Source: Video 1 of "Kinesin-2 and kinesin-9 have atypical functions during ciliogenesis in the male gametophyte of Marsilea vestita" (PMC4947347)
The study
The authors use RNAi, adding double-stranded RNA to microspores of the water fern Marsilea vestita when they are placed in water, to ask what one kinesin-2 and two kinesin-9 motor proteins do while male gametes form and build their cilia. Each male gametophyte makes 32 spermatids, which differentiate into coiled spermatozoids with about 140 cilia each.

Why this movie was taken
It is the untreated control (no double-stranded RNA), filmed at the end of development, about 11 h after the microspores were put in water, when gametes leave the microspore. It is the reference for the knockdown movies. Live cells in culture medium in a shallow coverslip-bottomed dish; differential interference contrast (DIC), monochrome camera, no fluorescent marker. Single panel. Methods give 30 frames per second; the printed clock runs from 16:39:32.569 to 16:39:51.792, about 19 s over 481 frames (nearer 25 per second). No scale bar is visible and no scale is stated.

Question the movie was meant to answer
How do untreated gametes look, how are they arranged, and how do they behave around the time of release?

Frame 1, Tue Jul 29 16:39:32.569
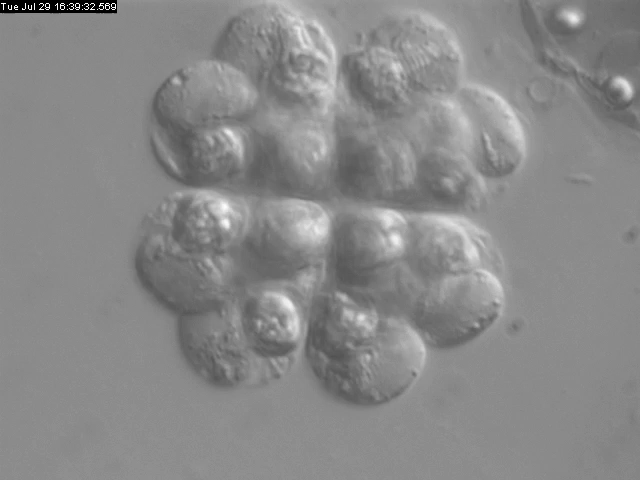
Marsilea packs sperm formation into about 11 hours. From other work, a hydrated microspore divides into sterile cells and two groups of 16 spermatids. Each spermatid then builds basal bodies de novo from a blepharoplast, and its nucleus and a microtubule ribbon elongate into a coil carrying about 140 cilia. Kinesin-2 usually hauls building material along growing cilia, while kinesin-9 is linked in other organisms to ciliary motility. Knocking these motors down asks what each contributes to gamete formation and ciliogenesis, and this untreated gametophyte sets the standard.

The gametes here look well differentiated but not yet dispersed. They sit as a clustered set in the medium, apparently outside the spore wall, part of which may be the curved edge nearby. Two straight, crossing boundaries divide them into four blocks, probably preserving earlier division planes; the longer one may separate the two antheridial groups. Many peripheral gametes pair a compact, textured body, probably the coiling cell, with a smoother rounded region, likely cytoplasm and its vesicle. One outer cell shows fine parallel ridges, consistent with ordered cilia or coil gyres, though DIC alone cannot tell which. Inner gametes lie out of focus, so all 32 cannot be counted, and a single frame cannot show whether cilia are beating.

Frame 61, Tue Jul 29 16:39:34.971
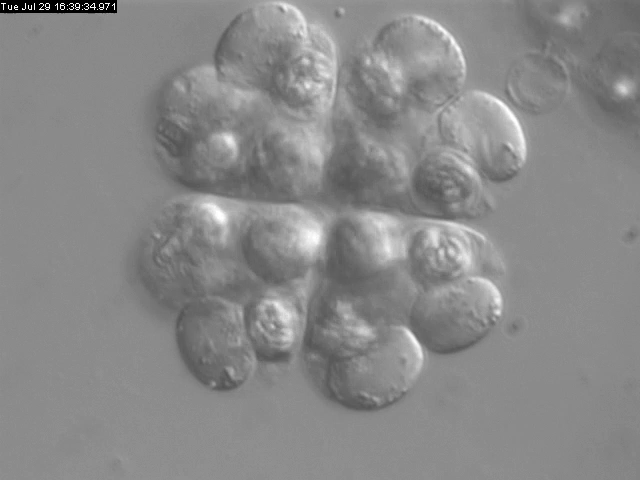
The gametes are already motile while still packed together. Once the focus settles after an early jump, the knobbly texture inside several compact bodies turns over within about 0.1 s, while their outlines and neighbours hold still. The clearest are beside the lower vertical boundary and on both sides of the long boundary's outer end; some deeper bodies also change. The same views come back about every 0.4 s in six gametes followed separately, so this is regular spinning rather than random writhing, probably about 2.5 turns per second if one repeat is one turn. It is probably driven by beating cilia, although individual cilia and beats are not resolved. Curved, nested lines in one of these bodies support coil gyres.

The smooth rounded regions change only slowly and show no such repeat, so drift or flow cannot explain the turnover. They are probably non-motile cytoplasm and vesicle, but the new focal plane gives many a separate outline, so the earlier pairing with a compact body in one cell is less certain; some could be sterile cells. The four blocks stay intact and no gamete swims away, so motility precedes dispersal here.

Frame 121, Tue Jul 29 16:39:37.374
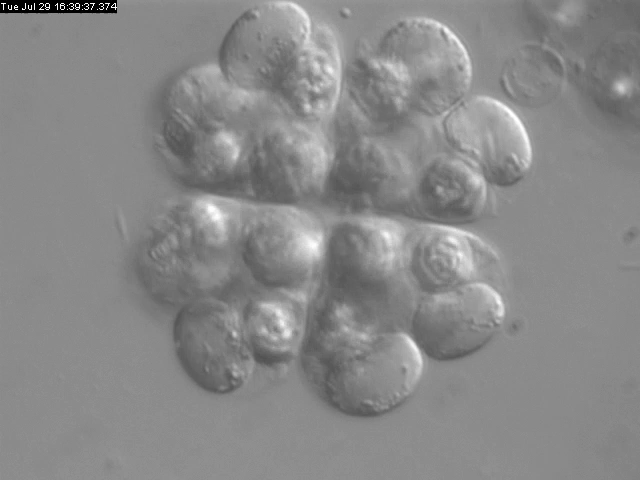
The spermatozoids keep spinning inside their own compartments without leaving them. The one just below the outer end of the long boundary is clearest: its knobbly surface gives way to nested rings around a centre by the end, while the rounded space enclosing it stays put. That fits a coiled cell seen nearly end-on at some phases of its turn, rather than cytoplasm churning at random, though a shift in its depth could contribute. Its neighbour across the boundary also changes continually. In both, as in the gametes of the other blocks, the sequence of views now repeats about every 0.36 s, slightly quicker than before.

In the upper block far from these two, the ridged body now looks more like a nested oval with faint hair-like lines at its edge. This favours turning gyres there, and the lines may be cilia, but no beat is resolved.

The ciliary motors therefore probably work before release, with the surrounding wall or matrix still holding each cell. The cluster rocks only slightly, its four blocks hold, and no gamete escapes.

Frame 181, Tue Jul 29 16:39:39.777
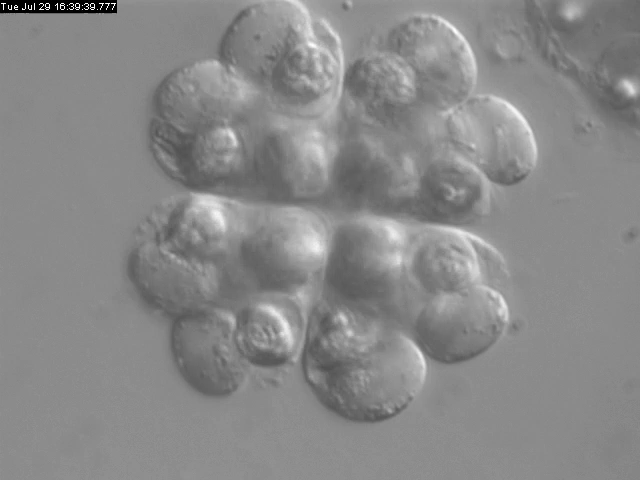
The spermatozoids deep in the cluster also look differentiated, so coiling is not confined to the rim. As the focus passes through them, inner bodies on both sides of the long boundary show knobbly or curved internal structure. The gamete just above the long boundary's outer end briefly shows a broad, ringed body with a narrow neck, so it has two ends of different width. One beside the upper vertical boundary carries a tuft of long, nearly parallel lines that persists for at least 0.4 s. These may be cilia lying along a similar narrow end, though a fold or ridged surface is possible.

The focus then moves to another plane, so much of the apparent change is depth rather than behaviour. Turning still shows where the plane holds: the gamete above the long boundary's outer end alternates between coarse texture and concentric rings while its surroundings stay put. It too gives the end-on coil view once per turn.

In this plane, compact bodies beside the vertical boundary sit within smooth, rounded outlines. These could be a confining wall or matrix, or a vesicle belonging to the gamete itself. No compartment visibly opens, and no gamete leaves.

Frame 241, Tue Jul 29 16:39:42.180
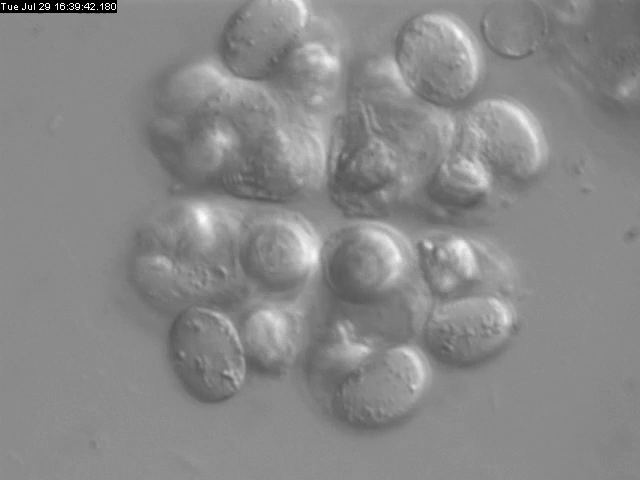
The spermatozoids are spinning regularly inside their compartments, and faster than at the start. For about 2 s the focus holds, and the gamete just above the long boundary's outer end shows rings, then a coarse crescent pressed to one side with a moving bright knob, then rings again. Its neighbour below also changes its knobbly pattern repeatedly without leaving its space. In both, and in gametes of the other blocks, the same view returns about every 0.32 s, or roughly three turns per second if one repeat is one turn. Such a steady repeat fits a coil spinning about one axis that is tilted to the line of sight, better than free tumbling. Cilia probably supply the torque while something prevents forward travel; the quickening could mean stronger beating or weaker resistance.

The focus then shifts over about half a second. The tuft of long lines beside the upper vertical boundary is seen again, so it is a lasting structure. Two inner bodies below the long boundary show concentric rings, perhaps gyres, though defocus can also ring a rounded body. Smooth peripheral ovals now have closed outlines and discrete granules, possibly plastids in cytoplasmic vesicles. The apparent opening of spaces is a depth effect, and no gamete escapes.

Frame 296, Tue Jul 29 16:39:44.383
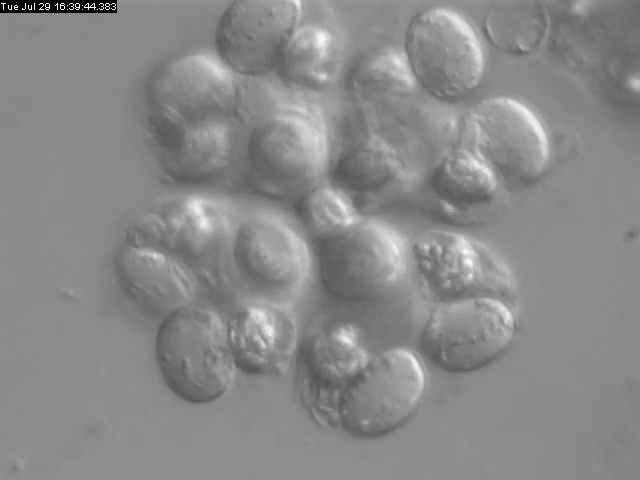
A spermatozoid now appears in the space where the two boundaries cross, the first change in the cluster's arrangement. About 0.7 s into the interval a small blurred body appears there within 0.04 s, where none was seen before. It lengthens along the gap and stays, while most of its neighbours hold their focus. The final focus shift sharpens it into a compact, ridged body, like a small coiled gamete. It probably swam or squeezed in from another depth, driven by its cilia; neither its origin nor an opening envelope is visible, so it could also have been pushed out. It has changed place without leaving the cluster.

The inner gamete below the long boundary, beside the vertical one, turns crisp in that same moment and then alternates between knobbly texture and concentric rings at steady focus. That favours gyres in a turning coil over the defocus rings I allowed for earlier. Several gametes now repeat their views about every 0.28 s, faster again.

The tuft keeps its position and shape for nearly 2 s while the body beneath changes texture. The neighbouring gamete above the long boundary's outer end holds a short neck in one direction while its broad body turns. In a companion control recording, a free spermatozoid has just such a narrow end, made of tight gyres. The neck is probably that end of the coil, and the tuft may be a similar end with its cilia, although a membrane fold is not excluded.

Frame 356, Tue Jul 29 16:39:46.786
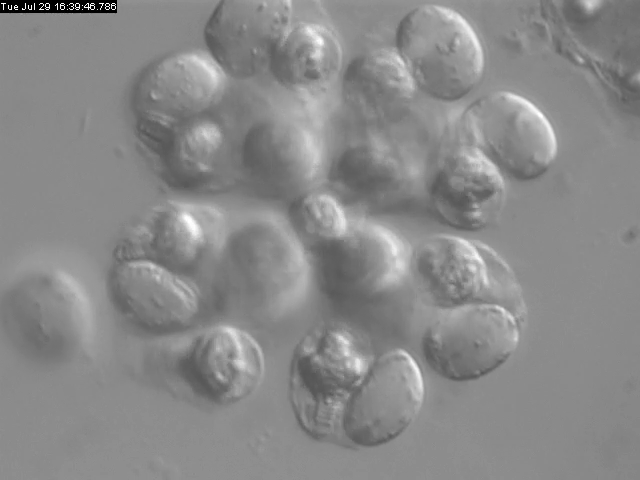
The first compartment gives way, and what leaves is a smooth oval rather than a coiled gamete. In the outer block below the long boundary, a smooth oval and a spinning spermatozoid sit side by side for nearly 2 s. Then, within about 0.08 s, the oval shoots outward by more than its own length, seen as a streak, and it almost stops over the next 0.12 s. So sudden a start and so quick a stop fit the release of stored strain as a wall or matrix tears, perhaps helped by the gamete's ciliary pushing, rather than swimming. A torn-looking film lingers briefly where the pair had been. The oval could be shed cytoplasm or a sterile cell.

The spermatozoid shifts into the vacated space and rounds up, changing from knobbly to curved gyres, with a clear, rounded outline on one side. That outline resembles the vesicle a free control spermatozoid carries in a companion recording, so it need not be a holding envelope. The cell is loosened but has not swum off.

The body at the crossing stays put while its ridges change, so it turns but remains held. Before the rupture, several gametes in other blocks were still repeating their views about every 0.28 s. The other blocks stay together, so release is local rather than synchronous.

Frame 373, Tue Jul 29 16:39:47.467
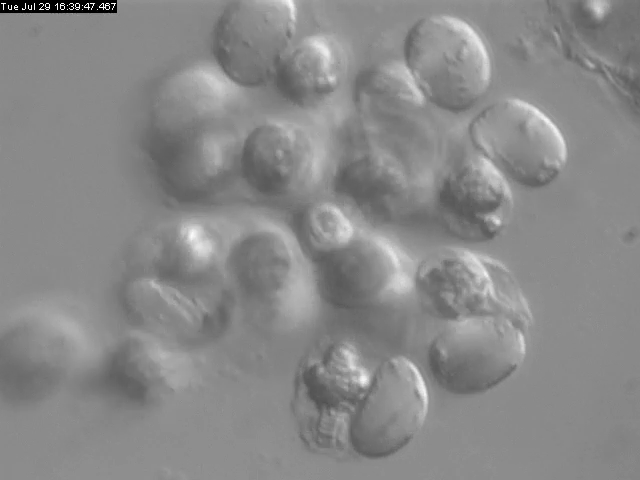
The loosened spermatozoid now leaves the cluster, the first coiled gamete seen to do so here. For about 0.55 s it edges outward while its gyres keep changing, with a rounded, clear outline that travels with it. In the last 0.12 s it jumps farther, to a blurred position outside its block and near the ejected oval. Because the outline moves with the cell, it is not a fixed compartment wall. It is probably the gamete's own vesicle, which a free control spermatozoid also carries in a companion recording, though a clinging sheath of matrix is possible.

The slow advance fits ciliary pushing against something that still resists; the jump probably marks the last attachment giving way, with elastic recoil possibly adding to the push. In that same step the blocks on this side blur while gametes on the opposite side stay sharp, so this part of the cluster probably tilted or recoiled in depth.

The body at the crossing now shows a ring but remains held. The other spermatozoids keep turning in place, so release remains local.

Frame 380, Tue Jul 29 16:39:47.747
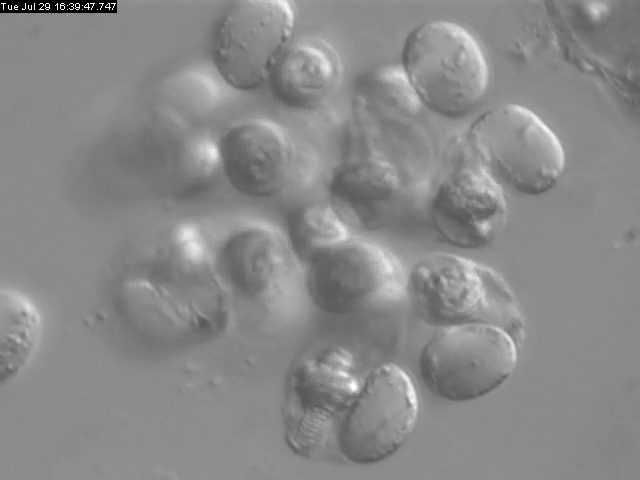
The first released spermatozoid now swims clear. It keeps moving away from the cluster, covering roughly half a body width or more every 0.04 s, and is gone by about 0.16 s, either beyond the view or out of focal depth. Passive recoil should fade quickly in a viscous medium, so this sustained speed favours propulsion by its cilia, although no individual beat is resolved.

The ejected oval does the opposite: it is carried outward only while the gamete passes it, then stops at the edge of the view. Once in focus it shows a closed outline and surface granules like those of the ovals still in the cluster. It therefore behaves as passive baggage, probably shed cytoplasm with plastids, though a sterile cell remains possible. At the same time a second large, featureless body slides out of the upper block on this side, strongly blurred and then slowing, so the rupture probably loosened that block too. Small granules along the gamete's path may be spilled contents.

The remaining gametes still turn in place. One at the cluster's far edge goes from knobbly to ringed within a clear, rounded outline. Another, beside a smooth oval, has a column of regular stacked bars projecting from its broad body, probably narrow gyres seen side-on.

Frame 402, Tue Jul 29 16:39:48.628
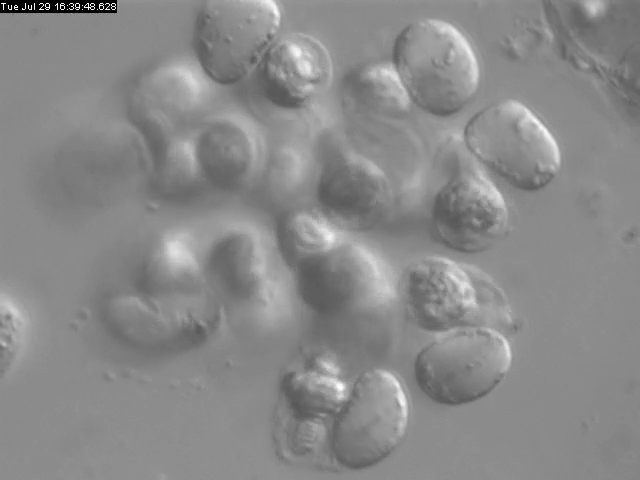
The cluster drifts as a whole toward the side of the first release and stretches slightly, although no further spermatozoid escapes. The blocks nearest the release shift that way about two to three times as far as the opposite rim, which moves in the same direction, while the spore wall barely moves. The cluster widens by only a few percent, so most of this is shared drift, with at most a little softening or swelling of the matrix. The blurred body beside the upper block moves outward too, featureless at this depth and about the size of a smooth oval.

The far-edge spermatozoid passes through rings, an open spiral and then coarse knobs beneath a round, clear outline. The spiral is the clearest end-on view yet of a continuous coil, and its loss fits a turn of a coil whose axis is tilted. The gamete across from it cycles similarly.

The lowermost gamete differs: its column of stacked bars persists throughout while its broader body changes. That fits tight gyres at a narrow end seen side-on, which keep this look as the coil spins about its own axis.

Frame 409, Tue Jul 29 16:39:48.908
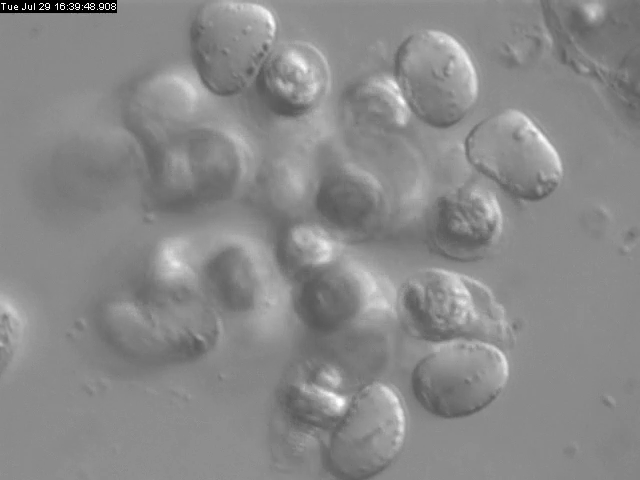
The spermatozoids keep spinning in place and none escapes. The gamete just above the long boundary's outer end goes from knobs to a notched crescent, a ringed view and knobs again within 0.28 s, differing almost every 0.04 s, which fits about one turn. It sits toward one side of its clear, rounded outline, exposing a crescent of space. A free control spermatozoid in a companion recording carries a similar clear vesicle behind its broad gyres, so this space may belong to the cell rather than to a compartment. Its neighbour below shows a hooked end, then nested curves, beside a wrinkled, granule-edged extension, perhaps a partly collapsed sac.

Most of the cluster shifts the same way without spreading further, and nearby loose granules move with it while the spore wall hardly moves. Local fluid flow is therefore likely, and some of the shift I attributed to loosening may have been drift.

The lowermost gamete's bars blur along with its clear outline while the adjacent oval stays sharp, so it probably tilts in depth. The compact body above them had already been changing texture, so the bars are one narrow part of the coil rather than the whole cell.

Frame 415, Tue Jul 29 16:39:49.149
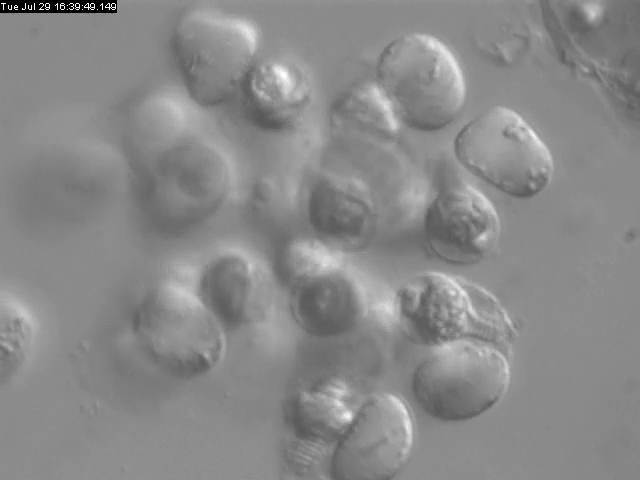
The cluster now turns as a loosely linked group while its spermatozoids keep spinning inside it. Cells at opposite ends shift sideways in opposite directions, so this is mostly rotation rather than the one-way shift of the last interval. Loose debris near the spore wall and granules on the far side move along with neighbouring cells, which favours swirling fluid, perhaps stirred partly by the gametes' cilia. The still-attached spore wall stays put. This weakens my earlier reading of matrix loosening, although the outer smooth oval in the block of the first release shifts differently and may be more loosely held.

The gamete above the long boundary's outer end again changes between rings, notches and coils almost every 0.04 s within a rounded outline. Its neighbour becomes a knobbly ball, and the sac beside it now holds a short, crossbarred column joined to the body. The column resembles the narrow run of gyres on the lowermost gamete, so this cell probably shows the same polarity, with a thin film still arching over it.

The lowermost gamete's bars sharpen again as the compact body above them changes, supporting tilting and a distinct narrow end. No further gamete escapes.

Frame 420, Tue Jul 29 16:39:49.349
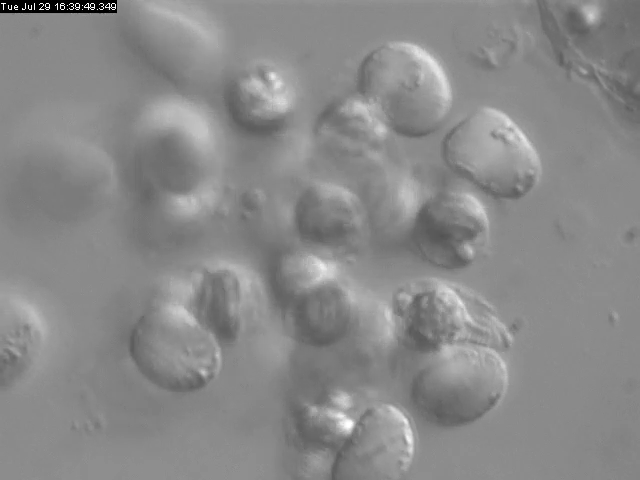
Another smooth oval now begins to pull away from its spermatozoid, so the cluster is loosening at a second site. In the upper block, the oval edges outward for about 0.16 s, then jumps farther and blurs in the last 0.04 s, opening a gap beside its gamete, which keeps changing texture but stays behind. This resembles the first oval's ejection, and probably reflects a weakened matrix link giving way. Unlike then, the gamete has not followed, and the oval may also be tilting in depth. The blurred body that slid out of this side of the cluster earlier comes near enough to focus to show an even surface and a rounded edge without gyres, so it is probably a shed oval as well.

The cluster's rotation continues, its upper cells moving sideways and those on the first-release side downward with nearby debris, so swirling fluid may add to the pull. The spore wall stays put.

The gamete above the long boundary's outer end exposes a rounded knob beneath a curved band, possibly a coil end or attached cytoplasm. The gamete left beside the first release site now shows lengthwise bars within a clear outline, a likely side view of gyres. No further coiled gamete escapes.

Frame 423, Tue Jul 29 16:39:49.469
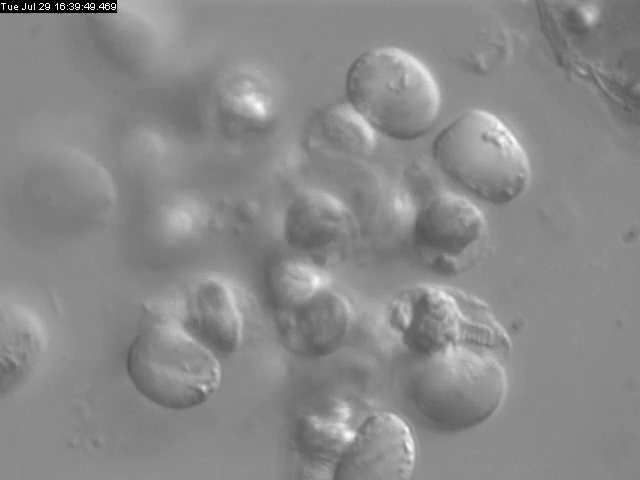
A second coiled spermatozoid now swims off, again from the blocks on the side of the first release. The rounded gamete lying deeper in the upper block, which showed nested gyres a few tenths of a second ago, leaves its place beside a blurred oval within about 0.08 s. It passes through the gap opened by the departing upper oval, toward the gamete stranded there, as a dark blur. The blurred oval it lay against stays, and nearby granules keep their focus, so this is one body moving quickly and not a change of focal plane. Ciliary propulsion probably carries it, although defocus hides its cilia.

The upper smooth oval keeps drifting outward while its own spermatozoid shifts slightly the other way, so that widening gap is real separation and not just tilt.

Below the long boundary's outer end, the column beside the knobbly gamete shows regular crossbars, as expected of a narrow run of gyres joined to the body. The gamete above rotates its notch and knob beneath its rounded outline.

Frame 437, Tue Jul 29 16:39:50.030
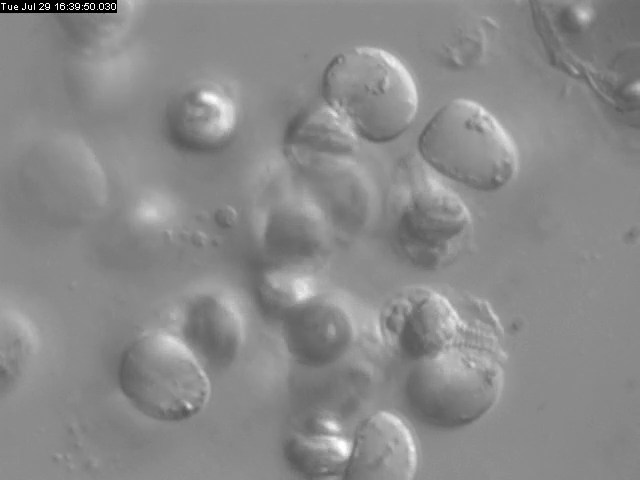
The second released spermatozoid finishes its escape while a third works loose. The dark blur crosses behind or in front of the gamete left by the upper oval and is out of sight within about 0.12 s, having kept its speed for several body widths, which favours swimming.

The gamete left behind by the upper oval moves outward about twice as far as its neighbours, so a gap opens between it and the cluster. As it sharpens into focus, a knob and curl on its rounded body change position every few frames. Its cilia are probably spinning it rather than carrying it along, perhaps because something unseen still tethers it.

The compact blurred body that lay against the departed gamete now shifts abruptly toward the departing oval in the last 0.2 s. It may be another release or a dragged oval, but focus hides its identity.

The gamete beside the uppermost oval shows parallel bands, likely gyres seen side-on, and the oval is notched where they touch, suggesting they still press together. Below the long boundary, the crossbars disappear and return beside the knobbly body. That fits a narrow run of gyres turning in and out of focus, though the sac's outline now looks frayed.

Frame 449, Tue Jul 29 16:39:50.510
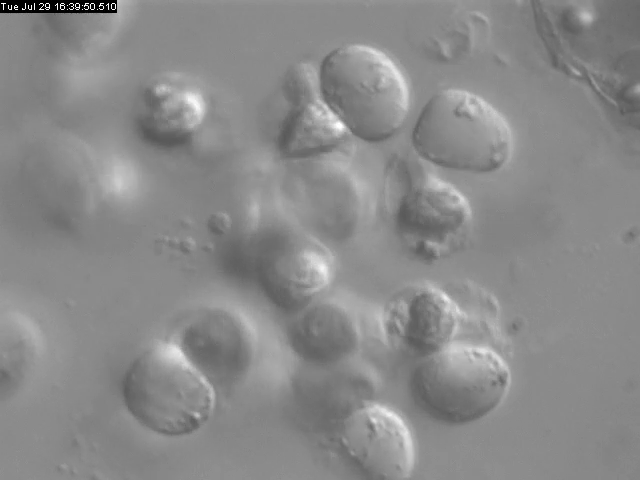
The lowermost spermatozoid leaves its smooth oval and the cluster, the third coiled gamete seen to go. Its stacked bars break into knobs, it slides past the oval within 0.16 s, and it is beyond the view by 0.24 s. The cluster barely moves then, so drift cannot explain the exit; ciliary propulsion probably does, helped by a failing attachment. The oval stays behind, which supports the idea that spermatozoids swim off without this probable residual cytoplasm. In the centre, the rounded inner gamete beside the upper vertical boundary also begins to slide toward the release side, blurring as it goes.

The gamete loosened by the upper oval is much slower, still turning as it moves outward. The blurred body nearby drifts the same way.

The gamete beside the uppermost oval becomes wedge-shaped and shows a narrow knob along the oval in the last 0.1 s or so, while the oval loses its notch. The knob is probably the narrow end of the coil swinging into view. Above the long boundary's outer end, a gamete shows its tapered neck again, with thin lines beside it. Neck and lines resemble the narrow end and flaring cilia of a free control spermatozoid in a companion recording, though stretched envelope is not excluded.

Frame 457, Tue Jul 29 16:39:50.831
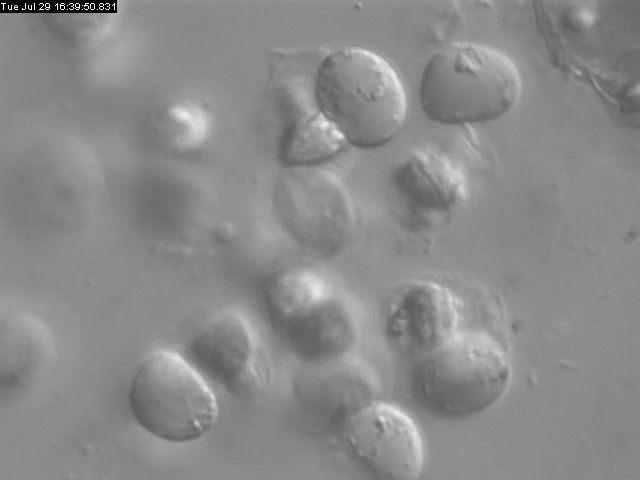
Spermatozoids are now parting from their smooth ovals and from the cluster at several sites. The rounded inner gamete that lay beside the upper vertical boundary slides out from the centre, slowly at first and then fast over the last 0.12 s, as a dark blur. Its earlier position and curved inner structure make it probably a coiled gamete, and its path crosses the release side.

Above the long boundary's outer end, the tapered neck disappears within 0.12 s and the oval moves outward, opening a gap. The gamete follows more slowly while its ridges change. The clear outline behind it is lost, and a small patch of granules stays where it had been, so it has probably shed its own vesicle's contents. Fine lines on the side facing the oval are probably cilia at its narrow end.

On the side of the first release, another gamete becomes elongated, with a thin loop at its far end, probably a side view of its narrow end and a few cilia.

The wedge-shaped gamete stays pressed to the uppermost oval. Its knob shows regular crossbars before blurring, so it is a narrow run of gyres. The faint, angular film around it resembles the cilia flaring from this end of a free control spermatozoid. The gamete freed by the upper oval drifts back slightly, so it is not yet swimming steadily outward.

